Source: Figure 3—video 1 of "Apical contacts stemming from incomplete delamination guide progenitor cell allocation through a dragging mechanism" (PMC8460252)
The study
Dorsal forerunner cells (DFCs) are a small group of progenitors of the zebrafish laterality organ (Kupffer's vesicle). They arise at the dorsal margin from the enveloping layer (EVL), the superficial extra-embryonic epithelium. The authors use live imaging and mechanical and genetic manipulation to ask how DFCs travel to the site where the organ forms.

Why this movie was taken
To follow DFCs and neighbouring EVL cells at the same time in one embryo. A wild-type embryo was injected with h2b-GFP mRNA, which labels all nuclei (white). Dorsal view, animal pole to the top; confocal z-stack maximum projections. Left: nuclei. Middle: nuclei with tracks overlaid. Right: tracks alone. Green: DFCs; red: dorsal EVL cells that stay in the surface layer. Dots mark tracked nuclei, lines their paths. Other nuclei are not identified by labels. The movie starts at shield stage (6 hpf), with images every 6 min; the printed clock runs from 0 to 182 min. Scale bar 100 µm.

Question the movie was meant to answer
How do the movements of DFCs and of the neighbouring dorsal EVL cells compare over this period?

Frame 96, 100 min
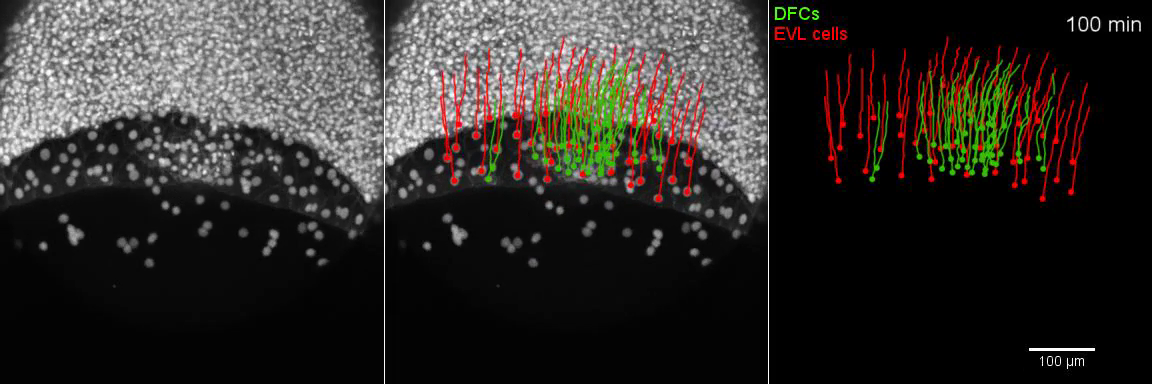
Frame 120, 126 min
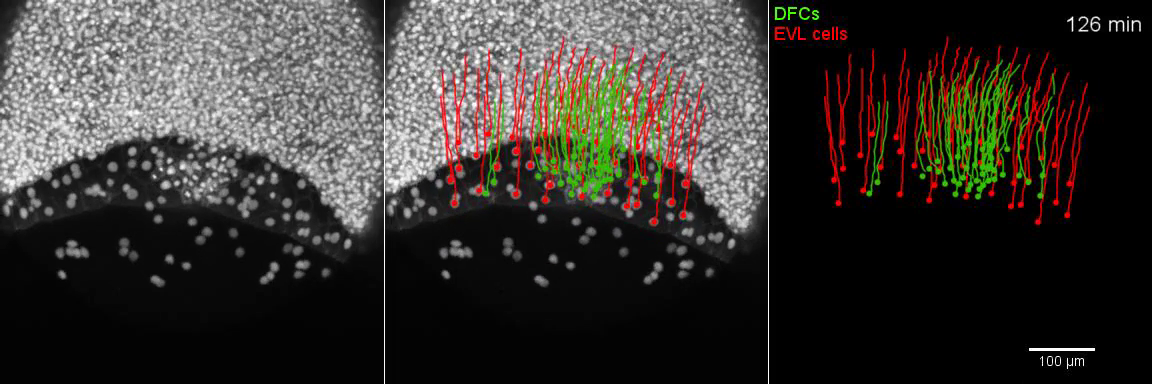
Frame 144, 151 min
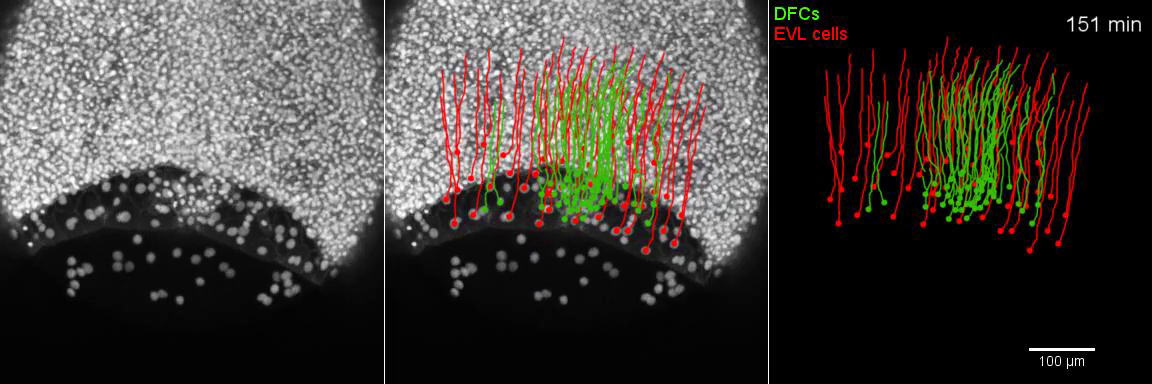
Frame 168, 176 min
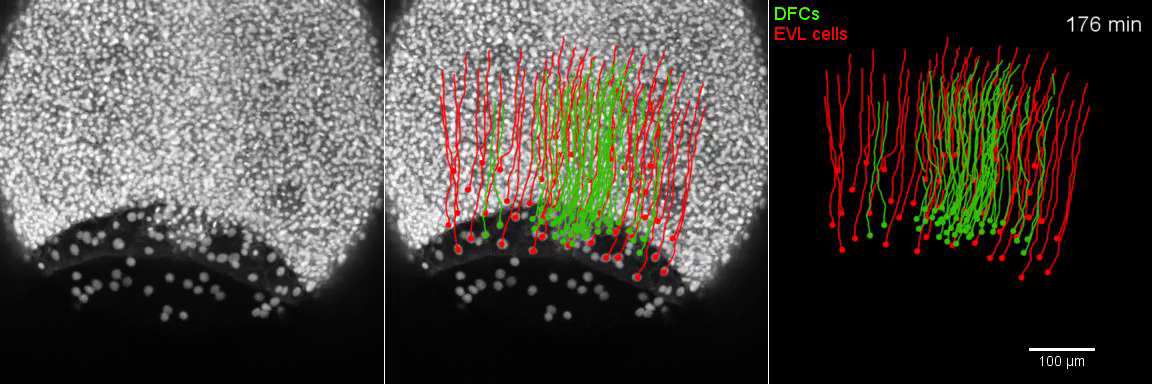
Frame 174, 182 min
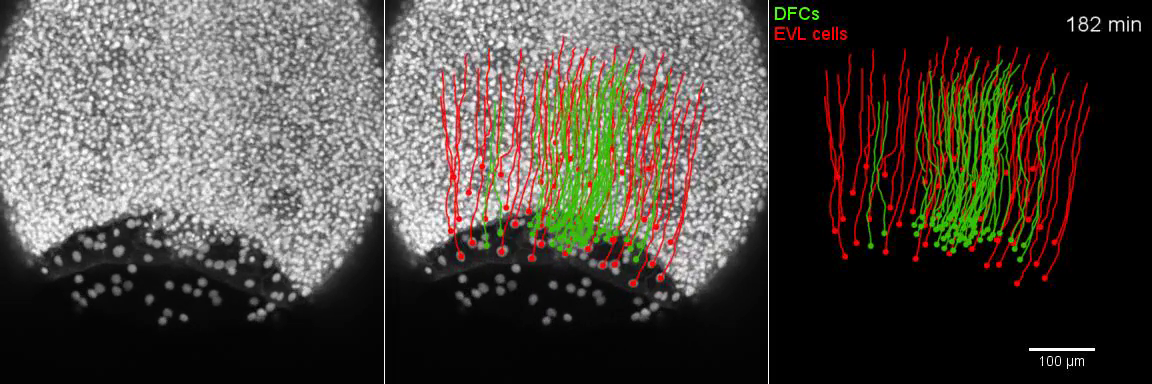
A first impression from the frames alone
Rear DFCs overtake the EVL above them and the group compacts. Tracks show rear DFCs moving faster than EVL nuclei at their level while leaders stay near margin speed, so the group shortens as the epithelium stretches. Uniform towing by the overlying EVL cannot explain the rear cells. Candidate causes are pulling through DFC-DFC contacts, pushing by the deep cells that arrive at the same time, or active migration. Whether compaction starts before or after deep-cell contact is a useful discriminator.

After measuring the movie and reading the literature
Forerunner cell group shortens late in its journey
In one embryo the cluster of laterality-organ progenitors first lengthens and then, over the last hour or so of the movie, shortens front to back by about 40%, with rear cells moving faster than front cells; it was not shown that the rear cells outrun the surface sheet directly above them.

Two parts of the first reading did not hold. Rear forerunner cells (DFCs) were not shown to outrun the enveloping layer (EVL) above them: in the last window 6 of 9 rear cells exceed the local EVL estimate, but the mean excess is -0.01 um/min with limits -0.42 to +0.28, and across nine windows there is no consistent excess. Leaders do not quite keep EVL pace: 7 or 8 of 9 front cells are slower than the local EVL in each window from 94 to 169 min. And the late shortening was not robust in the one other movie that reaches the stage.

What holds, in one embryo, is the shortening. Using 22-29 dots per image and no identities, the spread along the animal-vegetal axis stays near 23-24 um until about 125 min and falls to 14 um by the end, with three thresholds and four sphere geometries. Earlier the group had lengthened. Among 18 gap-free tracks in the last 31 min the rear six average 1.9 and the front six 1.5 um/min, with overlap, and a negative gradient that survives sphere correction. A coarser fit with 26 tracks over 151-169 min did not show it. Only 9 of 34 of my DFC tracks agreed in both directions, and the authors' tracks are manual and 2D.

EVL nuclei behind the cluster, under deep cells, are slow (3 of 5, about 1.0-1.2 um/min), but the one level with the rear cells moves at 1.8. The stretched EVL behind is therefore not the sheet directly overhead.

The deep-cell edge accelerates from 0.8 to 2.2 um/min on the left flank, so pushing could help. But right-rear cells touch it from about 44 min while the group lengthens, so contact is not sufficient.

No cause was tested here. The simplest inference is loss of attachment plus cohesion: Fig 6E,F shows cells detaching and the cluster lagging at about 140 min, and Fig 7 shows compaction with contact area jumping at 8-8.5 hpf. Fig 3-supplement 1 shows axis alignment in another embryo. The Discussion leaves the last phase open and mentions the deep-cell margin.

What is left as new is small: a front/rear breakdown and a switch from lengthening to shortening in one embryo, which qualifies 'tightly matched'. Testing it needs 3D tracks, a separate EVL label and slowed deep-cell epiboly.

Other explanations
1. Pushing by, or confinement against, the deep-cell edge: about 30% as main cause, plausible as helper. For: outside the cluster, where detection is clean on the left flank, the edge speeds up 0.84, 1.31, 1.56, 1.98, 2.21 um/min (31-63, 63-94, 94-126, 126-151, 151-182 min), ending faster than most DFCs and tracked EVL; the last gap behind the left half closes at about 138-157 min. Against: right-rear DFCs lie at the edge (10th percentile distance about 0 um) from about 44 min, some 80 min before shortening and while the cluster lengthens, so contact alone is not sufficient; the edge accelerates gradually from about 63 min with no step at the onset of shortening. Flank speeds are not sphere-corrected; under the cluster the detector leaks after about 138 min.
2. Non-uniform EVL towing: about 10%. The EVL nucleus level with the rear DFCs moves about as fast as they do (1.79). It does not explain the front lag.
3. Active migration: under 5% as sole cause; Rac1-T17N clusters still move vegetally and protrusions are mainly lateral and animal.
4. Projection or tracking artefact: unlikely for compaction; not excluded for rear overtaking. The authors tracked manually in 2D on maximum projections.

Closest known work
Nearest opened: PMC8460252 (the source). Same: compaction, late decoupling from the margin, detached cells kept by contact. Different: cluster centre and mean spacing, not front versus rear. Left as new: the front/rear breakdown and the switch from lengthening to shortening, in one embryo. PMC4958335 (passages opened): DFC protrusions bounce back from axial mesoderm cells and the boundary depends on Ephb4b-Efnb2b; same rear contact, but about dispersal; no rear speed or shortening in the passages read. Abstract or opening only, from searches: PMC11374761 (Cdon) and PMC3158084 (Wdr18), clustering defects; PMC5465322 (killifish EVL-led spreading). Oteiza 2008 and 2010, cited by the source for clustering, were not found or opened, so prior description there is not excluded.

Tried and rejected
Disk detection of track heads without linking rules (hits on crossing lines); forward-only tracking (lost rear cells and a false stationary track at 0.0 um/min); deep-cell edge under the cluster after 138 min (leaks), replaced by flank edge. Local EVL fit at the cluster rear is kept as a failed test of overtaking, with too few EVL tracks. Foreshortening and threshold choice were tested and do not remove compaction; the dot measure needs no identities. Isolated windows not built on: rear faster in 7 of 8 cells at 56-75 min, and in 0 of 8 at 94-113 min. My first statement that Fig 1 video 1 weakly repeats the shortening is withdrawn: it depends on threshold.

